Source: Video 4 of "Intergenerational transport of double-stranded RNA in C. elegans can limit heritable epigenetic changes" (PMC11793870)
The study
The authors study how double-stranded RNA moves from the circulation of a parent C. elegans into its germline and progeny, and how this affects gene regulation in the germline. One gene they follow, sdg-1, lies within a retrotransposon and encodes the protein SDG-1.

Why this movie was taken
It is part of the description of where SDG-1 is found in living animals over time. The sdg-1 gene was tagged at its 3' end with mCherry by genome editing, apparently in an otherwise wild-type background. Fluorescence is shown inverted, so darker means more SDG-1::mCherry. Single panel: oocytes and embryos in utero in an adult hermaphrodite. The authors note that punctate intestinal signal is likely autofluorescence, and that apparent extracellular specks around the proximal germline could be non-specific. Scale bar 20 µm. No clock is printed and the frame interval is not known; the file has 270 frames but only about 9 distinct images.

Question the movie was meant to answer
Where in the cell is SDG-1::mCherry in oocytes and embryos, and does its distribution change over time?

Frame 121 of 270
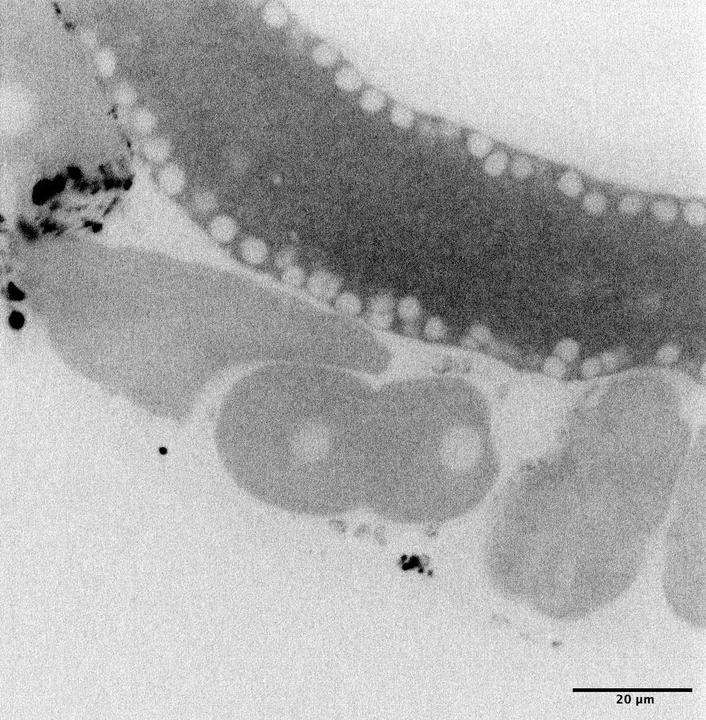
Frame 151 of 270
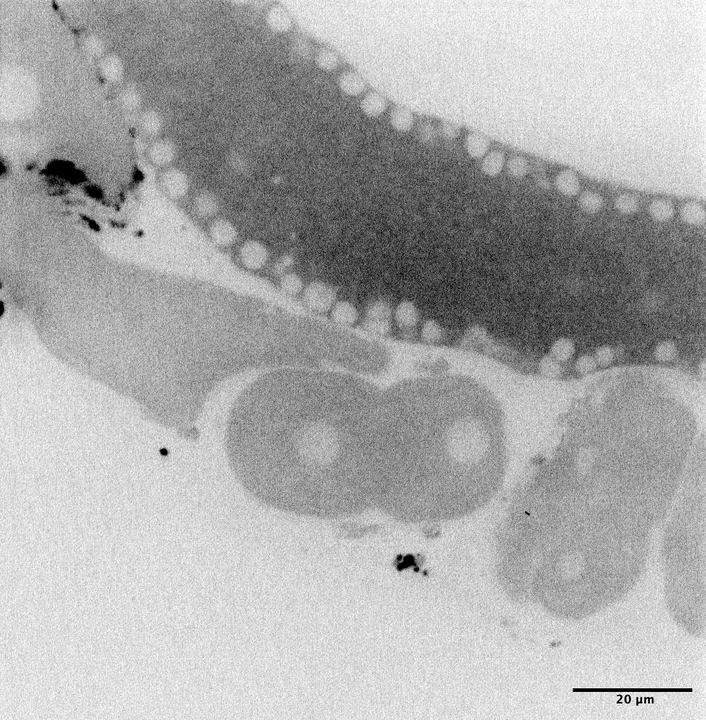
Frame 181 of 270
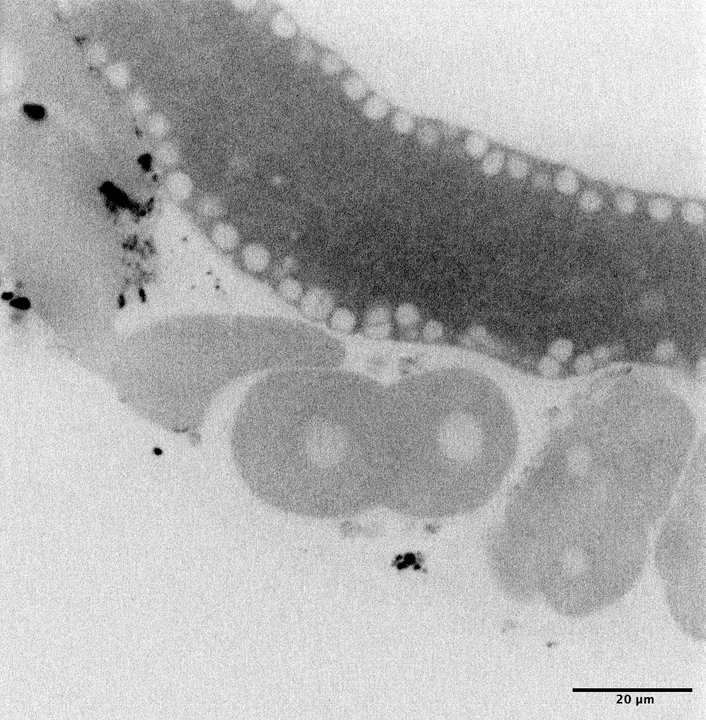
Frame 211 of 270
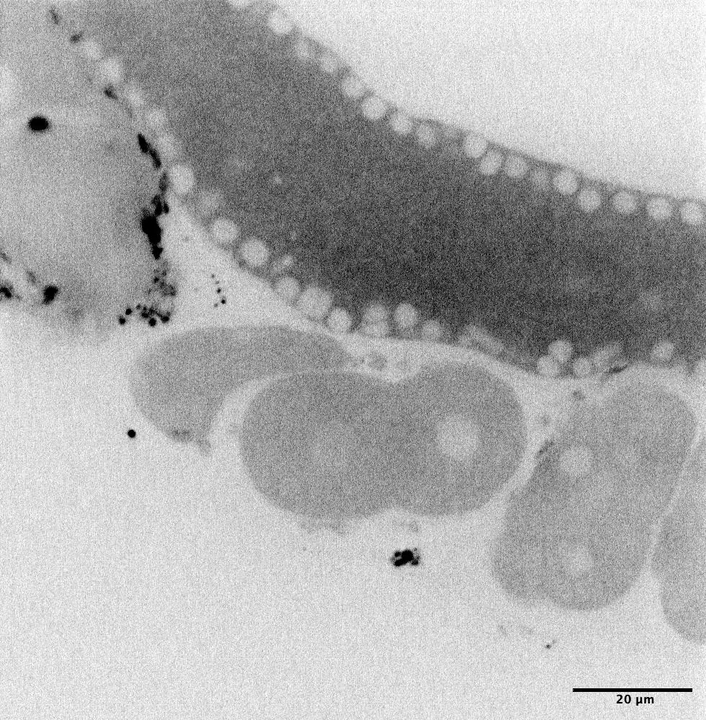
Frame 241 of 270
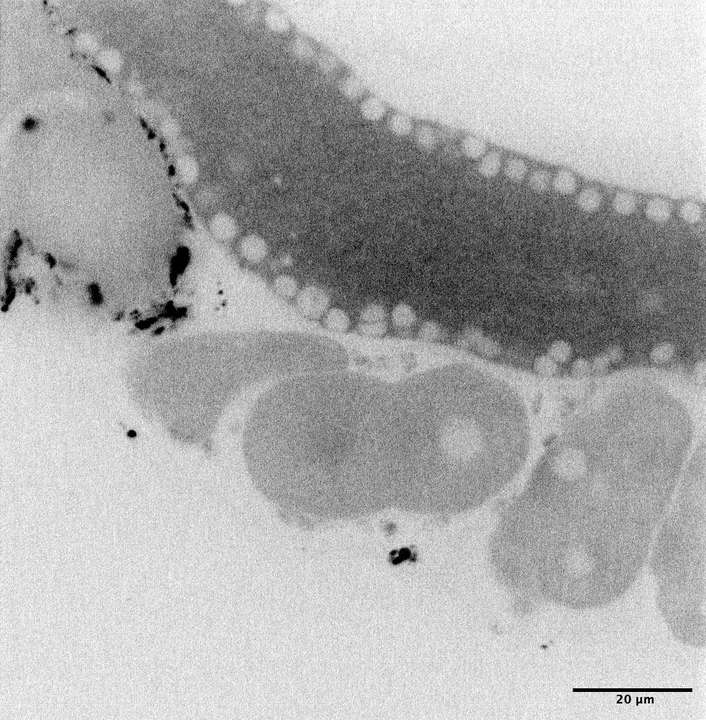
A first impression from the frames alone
SDG-1 in AB's nuclear region goes from excluded to near-equal to denser than cytoplasm, while P1 stays clear. Seen: a clear nucleus at 181, a fading clearing of similar size at 211, and a diffuse patch denser than cytoplasm in the same place at 241. P1 and two nuclei of the adjacent embryo stay clear in the same images. Simple opening of the envelope would bring the density up to the cytoplasmic level. The overshoot therefore needs another cause: active import, retention on chromatin or spindle, or exclusion of yolk and mitochondria from the nuclear volume (already shown to concentrate inert proteins in oocytes). Inference: entry is tied to AB's mitosis. The study probably reports cell-cycle entry in general; the overshoot is the part that remains open.

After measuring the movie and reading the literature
SDG-1 briefly concentrates where AB's nucleus was
In one filmed two-cell worm embryo, a protein kept out of the larger cell's nucleus floods in and becomes about a fifth to a quarter denser there than outside; the authors already state this behaviour, and its cause is untested.

In one two-celled embryo, the larger cell AB keeps SDG-1::mCherry out of its nucleus for seven images (0.56-0.67 of cytoplasm), then reads 0.83 and finally 1.24, while P1 stays at 0.50-0.56 over the last three images. What cannot be tested comes first: there is no envelope, ER or chromosome marker, no z-stack and no matched inert mCherry, so mitosis is inferred and mechanism is untested.

The event itself is real. Cytoplasm and background are steady and nothing is clipped. AB's patch is darker than all other cytoplasm sampled in its image, by a small margin, although one other image has a spot at 1.285. It lies about 3.6 µm from the earlier centre in an almost unmoved embryo, yet the old centre also reads 1.16. The dense state is seen in a single image.

It is not peculiar to AB. Of 8 nuclei that fade across Videos 2-4, 5 become dense: AB, a zygote (about 1.2), another embryo in Video 2 (1.39), and both nuclei of a Video 3 embryo (1.47 and 1.39). Three fade without becoming dense, which drift out of plane could explain. The movies look like one animal (inference), so these are repeated divisions. Video 1 holds a longer-lived dense patch without a clear phase that this account does not explain.

The reader's link to AB's mitosis is well supported. That simple opening cannot give an overshoot is fair, but a generic route exists. In C. elegans an inert GFP tetramer concentrates in the nuclear volume at breakdown in meiosis and early mitosis; organelle volume predicts 1.3-1.4-fold. AB fits. The evidence is not one-sided: three nuclei peak at 1.35-1.47; a small monomer and charge-altered tetramers fail to concentrate or barely do; GFP, mNG and MEX-5 do not accumulate in zygotes. Generic partitioning is the likelier cause, at about 65%, for SDG-1 in these embryos only. Lighter streaks in one zygote argue against bulk chromatin binding.

The source paper already says that SDG-1 'becomes enriched within nuclei upon nuclear envelope breakdown ... during early cell divisions in embryos', cites this video for entry in dividing embryos, and shows the same order in a zygote in Figure 7D. Its SDG-1-less mCherry is shown only in the germline.

Verdict: real and repeated, already reported; what is left is approximate ratios and an untested cause.

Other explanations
1. Selective retention of SDG-1 in the spindle region: about 22%. For: peaks of 1.35-1.47 in 3 nuclei; MEX-5, GFP and mNG do not accumulate. Against: AB's 1.24 and the zygote's 1.2 need nothing beyond exclusion; no spindle shape resolved in AB.
2. Active import while the envelope is still partly closed: about 8%. For: the Video 3 -1 oocyte nucleus is round and 1.5-fold dense. Against: ratios pass through 0.66-0.83 (AB, three others) or 1.06 (zygote) first, as leakage would, though one-image steps are too coarse to separate leak from import.
3. Chromatin binding: about 3%. Against: lighter streaks in the dense area, 1 zygote.
4. Focus shift, overlying object or noise as the whole event: about 2%. For: 3 of 8 fades show no dense phase, and AB's patch is off-centre by about 3.6 µm. Against: P1 and neighbours unchanged; dense phase in 4 other nuclei.

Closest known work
PMC11793870 (opened): same protein, same movie, same event in words. New here: only approximate ratios and the AB-before-P1 reading of one embryo.
PMC11222656 (opened; nearest for mechanism): tubulin, a non-polymerising tubulin and an inert GFP tetramer concentrate in the nuclear/spindle volume at breakdown, in meiosis and early mitosis; size and charge matter. Differs: not SDG-1.
PMC9273622 (opened): several dynein regulators and dextrans accumulate in the zygote's nascent spindle region; GFP, mNG and MEX-5 do not. Differs: not SDG-1; argues for selectivity.
PMC12495482 (abstract in search results only): ER is kept out of the meiotic spindle. Hayashi et al. 2012 (tubulin about twofold in mitotic embryos) is known here only as cited; not opened.

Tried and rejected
Noise: AB exceeds all sampled cytoplasm at 241, but not one spot in another image. Bleaching, gain, clipping: none found. Centre-picking bias: fixed old centre still gives 1.16. Whole-field focus: P1 and neighbours unchanged. My own measurements withdrawn: the Video 1 oocyte ratios of 2.3-2.55 and the Video 1 patch values in a check used a 'blank' box lying on an embryo; the Video 1 patch was redone with a proper blank. A check values for the Video 2 right embryo missed the nucleus and were redone. Drifting automatic centres in Video 2 zygote and one neighbour nucleus were not used. The reader's claim that the overshoot remains open as an observation is not upheld; its cause does remain open for SDG-1.

